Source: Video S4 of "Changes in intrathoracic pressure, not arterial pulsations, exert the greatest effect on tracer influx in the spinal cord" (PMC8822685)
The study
The authors change breathing mode, blood pressure or heart rate separately in anaesthetised male Sprague Dawley rats, and test how each affects the movement of tracers in the spinal cerebrospinal fluid (CSF) and their entry into the cord.

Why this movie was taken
It is the spontaneously breathing animal, to be compared with a mechanically ventilated control and with hypertensive and tachycardic animals. Two-photon imaging was done in vivo through a window over the upper thoracic cord (T3-T4 laminectomies), near surface blood vessels. Blue: 1 µm fluorescent microspheres injected with the CSF tracer into the cisterna magna. A fluorescent dextran given intravenously marks the inside of blood vessels (red or green channel; which one is used here is not stated). Crosses mark manually tracked microspheres and dotted lines their tracks; these are overlays. Single panel, filtered and background-subtracted. The printed clock runs from 7.12 to 119.92 s, on average about 0.4 s per frame, although the methods give 24 frames per second. Scale bar 50 µm.

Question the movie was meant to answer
How do individual microspheres move in the spinal subarachnoid space of a spontaneously breathing rat?

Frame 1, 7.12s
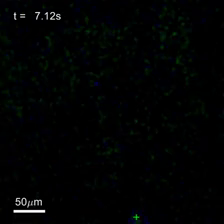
The spinal subarachnoid space is the CSF-filled layer between the arachnoid and the pia covering the cord, and arteries and veins run through it. Each heartbeat expands the arteries and pushes on this fluid. Spontaneous inspiration lowers pressure in the chest, changes venous filling around the cord and draws CSF along the canal. Positive-pressure ventilation reverses that pressure swing, which is why this animal is compared with a ventilated one. Microspheres 1 µm across diffuse little over seconds, so large displacements should report fluid motion: back-and-forth oscillation, net drift or both. In comparable anaesthetised rats the heart beats about 330 times and the chest moves about 50-55 times a minute (PMC8547081). At the stated 24 frames per second a beat would span four or five samples; the printed clock averages 0.4 s per frame, so the record is probably shown in excerpts.

At this moment the upper thoracic space holds very few detectable beads. One tracked microsphere lies at the very edge of the roughly 350 µm field, with no track behind it yet, so its direction is unknown. Its presence shows that beads released at the cisterna magna have reached T3-T4. Faint vascular-channel speckle is denser in an arch and in a second band beside it, probably two surface vessels, but it is too grainy here to trace a wall. In the companion ventilated recording vessels stay plainly visible, so filtering alone need not explain the weak outline, and it is not evidence that blood flow has stopped.

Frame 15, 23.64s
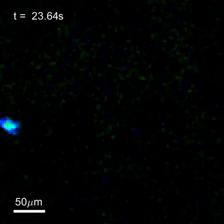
CSF in this layer is carrying beads through the window in brief passages, at different places and in different directions. By 12.08 s (printed as 12.80, a dropped zero) a bead has a straight track about 120 µm long. Two others, at 12.32 and 12.83 s, have tracks of roughly 30-40 µm that run in other directions. Each is a single step of about 0.04 s, so the long one is over 2 mm/s. Diffusion moves a 1 µm bead only about a micrometre in a second, so fluid motion must carry them. Reversal with breathing or heartbeat is plausible, but each bead is marked in only two frames and none is seen reversing.

The dropped zero explains the backward step of the clock, so these are short excerpts of one continuous record. Averaged over this interval, the vascular channel shows an arch-shaped outline and a second band beside it that hold their place, which gives the moving beads a fixed background, probably two surface vessels.

At 23.64 s another tracked microsphere shines brightly at the field's edge with no track. Its signal spans about 30 µm, larger than any bead so far, so it is probably a cluster or a blurred or moving bead.

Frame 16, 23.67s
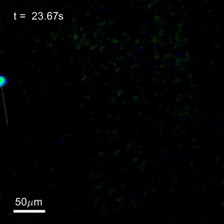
CSF at this spot is probably moving at millimetres per second. The tracked microsphere shifts about 70 µm, almost straight, in a printed 0.03 s, or roughly 2 mm/s if the manual track links the same bead. Diffusion could move it only a fraction of a micrometre in that time, so bulk flow is the likely carrier. Movement of the cord or its membranes could add to it, and a single pair of frames is too grainy to exclude that.

The interval is a small fraction of a rat heartbeat, typically 150-200 ms, and smaller still against a breath. It therefore catches one phase of any pulsation: one step cannot separate net drift from a stroke that later reverses, or cardiac from respiratory drive. The bead now sits at the field's edge, so its next movement may be lost.

Part of its signal lies outside the field, so its smaller, rounder look says nothing about whether the earlier 30 µm patch was a cluster, a blurred bead or motion distortion.

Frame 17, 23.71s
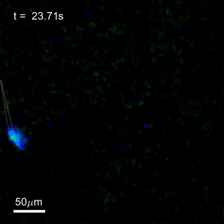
The CSF here reverses within a fraction of a second. The tracked microsphere turns back and travels about 90 µm in a printed 0.04 s, at least 2 mm/s, along nearly the same line it came by. It ends roughly 20 µm beyond where it was at 23.64 s. This is the first reversal seen in a single bead, and it supports oscillation here, leaving little net displacement after two large strokes. It is the only bright bead in view, so the link is plausible, though it touched the field's edge.

Out and back took about 0.07 s, shorter than a typical rat heartbeat and much shorter than a breath. A breath alone is therefore an unlikely driver of this turn; an arterial pulse, or some faster component of it, is possible, but sampling is sparse.

The bead's signal is long and irregular again now that it lies wholly in the field, which fits fast motion during the scan on top of an unusually large bright body.

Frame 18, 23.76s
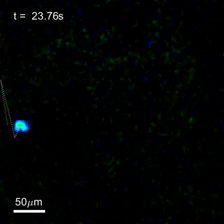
The CSF around this microsphere has slowed sharply after its two fast strokes. The bead moves only about 20 µm in a printed 0.05 s, roughly 0.4 mm/s, against about 2 mm/s before, and its signal is more compact, as expected if it smears less during the scan. It remains clearly larger than a single sharp bead, so a small cluster or a bead out of focus is likely.

The bead turns again, but it does not retrace its line: it moves partly back and partly sideways, ending about 20 µm to the side of where it was at 23.64 s. The motion is therefore not a simple closed oscillation along one axis. Fluid deflected around a nearby vessel or membrane, or movement of the cord, could explain the sideways shift.

A fast surge followed by a slower phase could be part of an arterial pulse, since all four positions span about 0.12 s, less than a typical rat heartbeat. Steps of about 0.04 s match the stated 24 frames per second, so turns between samples could still be missed. Whether the sideways shift becomes net drift needs further beats.

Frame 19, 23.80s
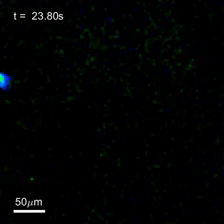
The CSF here surges again, carrying the microsphere back toward its earlier turning point and supporting a repeating oscillation. If the bright body at the field's edge is the same bead, it has moved about 80 µm in a printed 0.04 s, roughly 2 mm/s, after the slower step just before. It is cut by the edge, so its true centre may lie farther out. The dotted track has also disappeared, so the link rests on its being the only bright bead in view.

It was at nearly this spot at 23.67 s. A return after about 0.13 s is far faster than breathing. It is also faster than the roughly 0.18 s beat reported for comparable anaesthetised rats (about 330 a minute, PMC8547081), so one swing per heartbeat is not an easy fit. A fast heart, a secondary wave within each pulse, or sampling of only three points per swing could each explain it.

The sideways shift has not become visible drift: the bead ends with little net displacement from 23.67 s. Pulsatile movement of the cord or membranes could produce the same return.

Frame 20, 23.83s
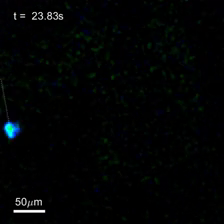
The CSF reverses again, carrying the microsphere back away from its turning point at the field's edge. The bead covers nearly 80 µm in a printed 0.03 s, over 2 mm/s, in the same general direction as the stroke at 23.67-23.71 s and for a similar distance. Outward and return strokes have therefore each repeated after about 0.12-0.13 s, strengthening the case for a fast oscillation rather than breathing alone. That rate is well above the reported heart rate of comparable rats, and without an ECG or pressure trace it cannot be called locked to the beat.

The dotted track returns and starts at the edge position, so the authors' tracking links this bead to the one at 23.80 s. It omits the earlier strokes, so continuity before then remains inferred.

Large strokes still produce little net displacement, which would mix CSF locally more than transport it. Whole-cord movement is an unlikely explanation: averaged over these same frames, the faint vessel outline still lies where it did before, while the bead swings by 80 µm.

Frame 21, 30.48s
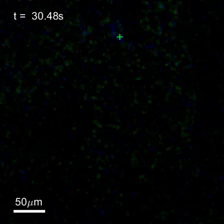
The CSF has carried the earlier microsphere out of the imaged plane or field at some point in this 6.65 s gap, while a different place, over 200 µm away, now holds a tracked bead. The gap spans dozens of heartbeats and probably several breaths, so the exit itself is unseen. Slow net drift, a breath-linked shift or a small movement in depth would each suffice, and strokes of about 80 µm could take a bead that close to the edge out of view without any drift. The loss therefore does not show net transport.

The newly marked bead has only faint microsphere signal beside its cross, far weaker than the last one. It probably lies out of focus or is moving fast through the thin optical section, though the earlier signal could also have come from a small cluster. It has no track yet, so its direction is unknown, and nothing links it to the earlier bead. Detectable beads remain sparse, so flow is sampled at isolated places and moments.

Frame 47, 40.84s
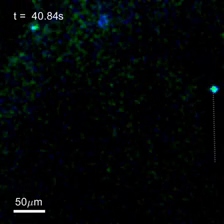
The CSF oscillates at more than one place in this space, which supports a general pattern rather than a quirk near the first bead. The bead marked at 30.48 s went out about 60 µm and partly doubled back, twice, within 0.19 s, ending about 40 µm from where it was first marked. From 34.07 to 34.52 s, on the other side of the window, another bead was followed through twelve samples in a row: strokes of up to about 40 µm turned at eight of its ten inner points, and it ended less than 30 µm from its start. Stroke size therefore varies, perhaps with distance from vessels or membranes.

This longer track gives a better rhythm than the first bead could: about one swing per 0.10 s. That is roughly twice the heart rate reported for comparable rats (about 330 a minute, PMC8547081), so a second wave within each pulse is possible, but neither it nor undersampling can be excluded. Under the fast swings the bead also rose and fell back slowly, over about 0.4 s.

At 40.84 s a bright bead near the field's edge has a straight track of about 115 µm with no reversal yet. Two untracked signals are probably other beads, though background also rises, so focus or filtering may contribute.

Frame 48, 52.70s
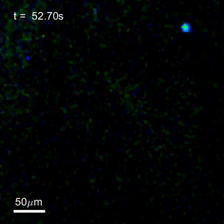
CSF has cleared the beads seen at 40.84 s from their earlier positions, and one bright microsphere now lies about 110 µm from where the last tracked bead was. The gap is 11.2 s if 52.70 is 52.07 with a dropped zero, as the earlier misprint suggests. It covers many heartbeats and probably several breaths, so this could be the same bead or a newcomer. The distance is therefore not a net displacement, and whether the straight 115 µm stroke reversed stays unresolved.

The two untracked signals on the other side of the window have also gone, which suggests suspended beads passing through rather than stuck to pia or arachnoid. In the companion ventilated recording, beads attached beside a vessel remain visible through most of the record, so attached beads would probably show here as well; none does.

The present bead is compact and round, but without a track its direction and phase are unknown. Its signal in a second channel is probably spill-over or the tracking cross, and does not place it inside a vessel.

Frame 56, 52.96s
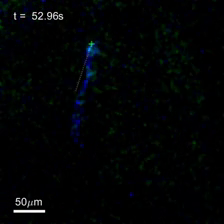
The CSF again oscillates, here almost along one line and faster than the first bead suggested. The bead seen at 52.07 s goes out by 52.11 s, comes back by 52.20 s, reaches the field's edge at 52.24 s, retreats by 52.28 s and is partly out again, by about 65 µm, at 52.32 s. The strokes into and out of 52.24 s, of 85-95 µm, nearly cancel, leaving roughly 5 µm net. The outward turns come 0.13 and then 0.08 s apart, an average near 0.10 s, as in the bead at 34.07-34.52 s. That is about twice the expected heart rate, so an arterial origin is possible but not shown.

Peak flow probably exceeds the 2 mm/s suggested by frame-to-frame steps. A bead elsewhere, compact at 52.92 s, is stretched into a 150 µm streak by 52.96 s, extending well past its marked 80 µm step. If one bead made this streak during a single scan, it moved several mm/s or more; several beads or averaging are alternatives.

The bead at 52.07 s was compact although mid-stroke, so a round outline does not mark a turning point.

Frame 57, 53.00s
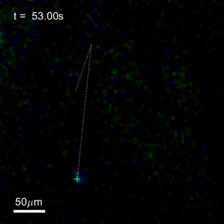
The CSF reverses and drives a much larger return stroke. The tracked microsphere goes back about 215 µm in a printed 0.04 s after a marked outward step of only about 80 µm, roughly 3-5 mm/s depending on how long the scan took to reach the bead's new place. Diffusion cannot do this, though moving membranes could contribute.

The long streak at 52.96 s lay close to this return line and is replaced by one small bead signal farther along it. It therefore more likely recorded one bead already turning back during the scan than the outward stroke or several beads.

The bead ends about 140 µm past its 52.92 s position, so these strokes do not cancel. That could be net drift or a breath-linked shift added to a faster pulsation, but the first point may simply have fallen mid-stroke. Whether the bead returns would help decide.

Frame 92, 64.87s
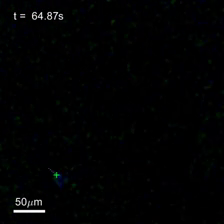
The CSF holds one bead at a new place while still shaking it back and forth. The bead of 53.00 s is followed without a break to 53.43 s, fourteen samples in all from 52.92 s. After its 215 µm stroke it moves up to about 60 µm either way, turning at ten of its twelve inner samples, roughly once per 0.10 s out and back. It never regains its starting place: it overshoots farther by 53.07 s, then drifts slowly back and still lies about 110 µm away at the end. So a slower shift lasting at least 0.4 s underlies the fast oscillation. A breath-linked movement or drift could produce it.

Long strokes recur. At 63.03-63.07 s a bead runs about 220 µm in one step, roughly 4-5 mm/s, and at 64.15 s another runs about 140 µm, both in nearly the same direction as the 53.00 s stroke. Three long strokes one way could mean the pulse is stronger in that direction, or that a slower movement adds to it; returns may have been missed. From 64.31 to 64.51 s a bead instead shifts about 70 µm the opposite way.

At 64.87 s a bead has moved only about 15 µm, so it may be in a slow phase or in slower fluid, though its faint, tapered signal suggests motion or defocus.

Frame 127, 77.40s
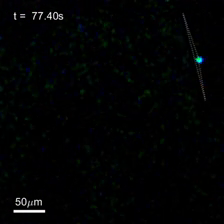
The CSF oscillates along local axes that differ between neighbouring places. In two beads tracked together at 67.04 s (printed 67.40), the strokes run about 165 and 120 µm, in directions roughly 35° apart. At 67.28 s two beads still show strokes along similar diverging axes, though one track also zigzags sideways. At 75.92 s two beads side by side move the same way but by about 95 and 38 µm. Rigid movement of the whole cord would carry both beads alike, so these differences weaken that explanation and favour fluid flow guided by vessels or membranes. Averaged over this interval, the vascular-channel outline again stands sharply in its usual place, which agrees.

A 155 µm stroke follows at 74.04 s. The present bead (77.04 s) has a track that folds along a narrow axis about 140 µm long, with at least two apparent reversals, and it now lies near its middle. Large strokes here largely cancel, which supports pulsatile mixing over steady transport. It turns at each of its last samples, again quicker than one swing per heartbeat, so the driver is not settled.

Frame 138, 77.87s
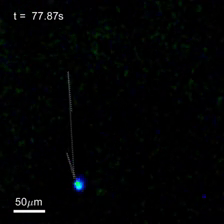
The CSF carries beads back and forth at the same quick rhythm as before, and one bead ends well away from where it began. The earlier bead kept to its narrow axis and still lay on it at 77.20 s, within about 25 µm of its 76.92 s place after strokes of up to 145 µm; its eight samples fit one swing per 0.10 s. A weakly detected bead at 77.64 s then has a 75 µm track in a very different direction, supporting locally guided flow.

The current bead, irregular and patchy at 77.71 s, has a folded track. It apparently moved about 60 µm one way, shot about 170 µm back by 77.79 s (roughly 3-4 mm/s for one 0.04 s step), then made a smaller excursion and returned to within about 10 µm. It lies about 115 µm from its start, but 0.16 s cannot distinguish drift or breathing from a sampled oscillation.

Turning at nearly every sample is what a 0.10 s swing gives at this frame rate. It is too fast for one swing per typical rat heartbeat. A secondary wave within the pulse, vibration or aliasing of a still faster motion could explain it.

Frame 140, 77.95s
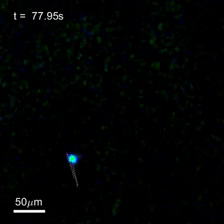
The CSF at this spot pauses, then reverses, without leaving its rhythm. The tracked microsphere shifts only about 4 µm in a printed 0.05 s (around 0.1 mm/s), then moves about 45 µm back in 0.03 s, at least 1 mm/s. It follows nearly the same axis as its last excursion and ends within about 15 µm of that turning point, which it apparently occupied 0.12 s before. A swing of 0.10 s lasts two and a half samples, so returns should appear after two samples at one time and three at another, as they do here. The pause is probably two samples falling on either side of a turn.

The 170 µm stroke has not been repeated or undone. The bead instead swings about 50 µm around a place some 75-120 µm from its start. That offset resembles the one held by the bead after 53.00 s, and could be a breath-linked shift or net drift beneath the fast pulsation, but 0.24 s is too short to tell.

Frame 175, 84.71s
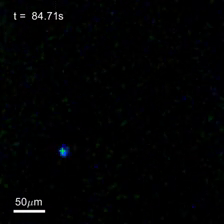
The CSF cancels one set of very large strokes here but not another. From 83.12 s a bead goes about 155 µm out, by 83.20 s about 205 µm back, then out again in two legs of about 95 and 110 µm separated by a sideways step and a short return. By 83.35 s it lies only about 30 µm from its first turning point. The 205 µm spanned by the visible track is therefore one return stroke, not net transport; the bead is faint in the middle of this path, so those points are less secure.

The bead of 83.84 s behaves differently. By 83.92 s it runs about 230 µm from the field's edge in one step, 3-5 mm/s. It overshoots a little at 84.00 s, then oscillates with strokes of up to about 70 µm while creeping back, and at 84.23 s still lies about 160 µm from its start. A fast run followed by a slow return over some 0.3 s suggests a slower swing beneath the quick one, perhaps linked to breathing, though no breathing trace is shown. The bead of 77.87 s likewise kept its offset until tracking stopped at 78.07 s.

The bead at 84.71 s lies about 80 µm from the last of these positions and could be the same. It has no track, so its phase is unknown.

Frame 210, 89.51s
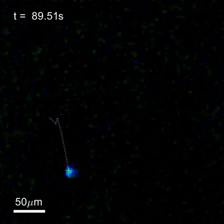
The CSF here passes from a slow phase into a surge, while fluid elsewhere in the window has already surged. The present bead made steps of about 15 µm or less from 89.31 to 89.43 s, zigzagging with little progress, then moved about 27 and 62 µm in the next two steps, from roughly 0.7 to 1.5 mm/s. Meanwhile, between 89.40 and 89.43 s, a bead on the other side of the window shot about 145 µm. Movement of the whole cord would have carried both, so the fluid itself differs between these places.

On a similar axis, a bead followed from 88.59 s had gone about 185 µm by 88.79 s, with a partial return on the way. It was then carried back while still tracked, lying about 110 µm from its start at 89.00 s. The present bead begins about 20 µm from there and is probably the same one. So a large shift, a slow partial return and a new surge follow one another about 0.9 s apart. In comparable rats a breath takes about 1.1-1.2 s (PMC8547081), so breathing could pace this, under fast strokes that continue throughout. Elsewhere, strokes folded closely at 87.95 s, supporting local oscillation.

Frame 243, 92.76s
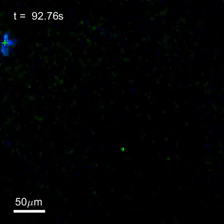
The CSF on this side of the window follows a stable local path and swings slowly along it. From 89.71 to 91.71 s, tracks there keep roughly one axis, within about 10°, while at 91.31 s a bead over 300 µm away makes a 50 µm stroke and partial return along an axis some 55° off. That fits flow guided by vessels or membranes better than rigid cord movement.

The outward shifts do not simply accumulate. The previous bead, tracked without a break, is about 90 µm farther out at the field's edge by 89.71 s, and by 89.87 s it has come back about 50 µm. Another goes out about 100 µm between 91.35 and 91.51 s and by 91.79 s is within about 25 µm of its start, with quick reversals throughout. The outward peaks at 88.79, 89.71 and 91.51 s are about 0.9 and 1.8 s apart, as if one swing had passed unseen. That is close to a breath, probably making breathing the better explanation than steady drift, but no breathing trace confirms it.

At 92.76 s a bright, irregular bead, or several, sits on the opposite side without a displayed track, so its direction is unknown. A lone spot in the second channel cannot be assigned.

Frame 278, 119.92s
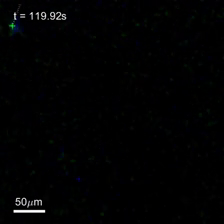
The CSF is still pulsing beads along local paths as the record ends. From 93.40 s one bead goes about 145 µm out, runs about 220 µm back by 93.48 s (3-5 mm/s), makes shorter strokes to 93.59 s, then shoots about 150 µm out again at 93.64 s and returns. After 0.28 s it is within about 15 µm of its start, so the short strokes were not a dying oscillation and large ones can cancel almost fully. From 97.95 to 98.31 s a bead swings within about 90 µm along a narrow axis, again about once per 0.10 s, and by 98.84 s another moved about 15 µm, then about 85 µm the opposite way.

At 119.92 s the dim, smeared bead has shifted about 37 µm, on an axis roughly 40° from the 98.84 s stroke, consistent with locally guided flow. The 21 s gap without a displayed track does not mean flow stopped.

Taken together from 83 s on, the tracks share a slow swing of about 0.93 s under the fast one, and beads come into view at that same interval. Breathing at some 64 a minute would fit. Reversing millimetre-per-second flow is well supported; the source of the fast swing, and any slow net transport, remain unresolved.

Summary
CSF carries the microspheres rapidly back and forth through the spinal subarachnoid space, along paths that lie mostly beside surface vessels. Averaging the vascular channel brings out two faint outlines, an arch and a band beside it. Most bright beads lie in the gap under the arch or along the outer side of the band. Few beads are detectable at once, so the movie samples this flow briefly and in different places.

From 23.64 to 23.83 s, one apparent bead makes repeated 70-95 µm strokes at about 2 mm/s, with a slower step between, and returns near its turning point. Longer tracks, such as 34.07-34.52, 76.92-77.20 and 97.95-98.31 s, show about ten swings per second. At 52.96-53.00 s a bead streaks and runs about 215 µm, roughly 3-5 mm/s, and is then held about 110 µm away to 53.43 s while still oscillating. Around 67 s, two beads tracked together move along different axes. At 83.12-83.35 and 93.40-93.68 s strokes of 150-220 µm nearly cancel; after 83.92 s a 230 µm run is only partly undone. From 88.6 to 91.8 s beads repeatedly shift out and drift back. The last bead, at 119.92 s, moves about 37 µm.

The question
The movie answers this partly. Individual microspheres move in fast, uneven, reversing strokes, from tens to over 200 µm long, at up to several mm/s, though scanning makes speeds approximate. Diffusion is far too slow. The vessel outline shifts only a few micrometres between opposite bead positions, so movement of the cord is not the main cause.

Two time scales appear. The fast swing lasts about 0.10 s. A slower out-and-back, lasting at least 0.3-0.4 s within single tracks, lies beneath it; after 83 s it fits a period of about 0.93 s, near the 50-55 breaths a minute of comparable rats (PMC8547081). This makes a breathing contribution plausible. It was not established earlier in the record, and no breathing trace or ECG is shown. Slow net transport, and any difference from ventilation, cannot be settled from this movie alone.

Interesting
1. CSF follows different axes at neighbouring places. Two beads around 67 s move about 35° apart, and at 89.40-89.43 s one bead jumps 145 µm while another, across the window, hardly moves. With the vessel outline standing still, this points to flow guided by vessels or membranes. Fairly sure. Imaging labelled vessels and meninges in three dimensions with the beads would test it.

2. The fast swing, about ten per second, is nearly twice the 330 beats a minute reported for comparable rats (PMC8547081). It could be a second wave within each arterial pulse, an unusually fast heart, vibration or a still faster motion aliased by about 24 frames per second. In mouse brain, flow beside arteries follows each heartbeat (PMC6242982), so a cardiac origin is a reasonable guess. Good confidence in the sampled rhythm, low in its source. Faster imaging with ECG, then changing the heart rate, would decide.

3. The slow swing of about 0.93 s appears both in bead displacement and in when beads come into view after 83 s. Breathing may move CSF along the cord and also move beads through the focal plane. Low to moderate confidence, since the pattern was found afterwards in one animal. Tracking with a breathing trace and a brief breath-hold would test it.

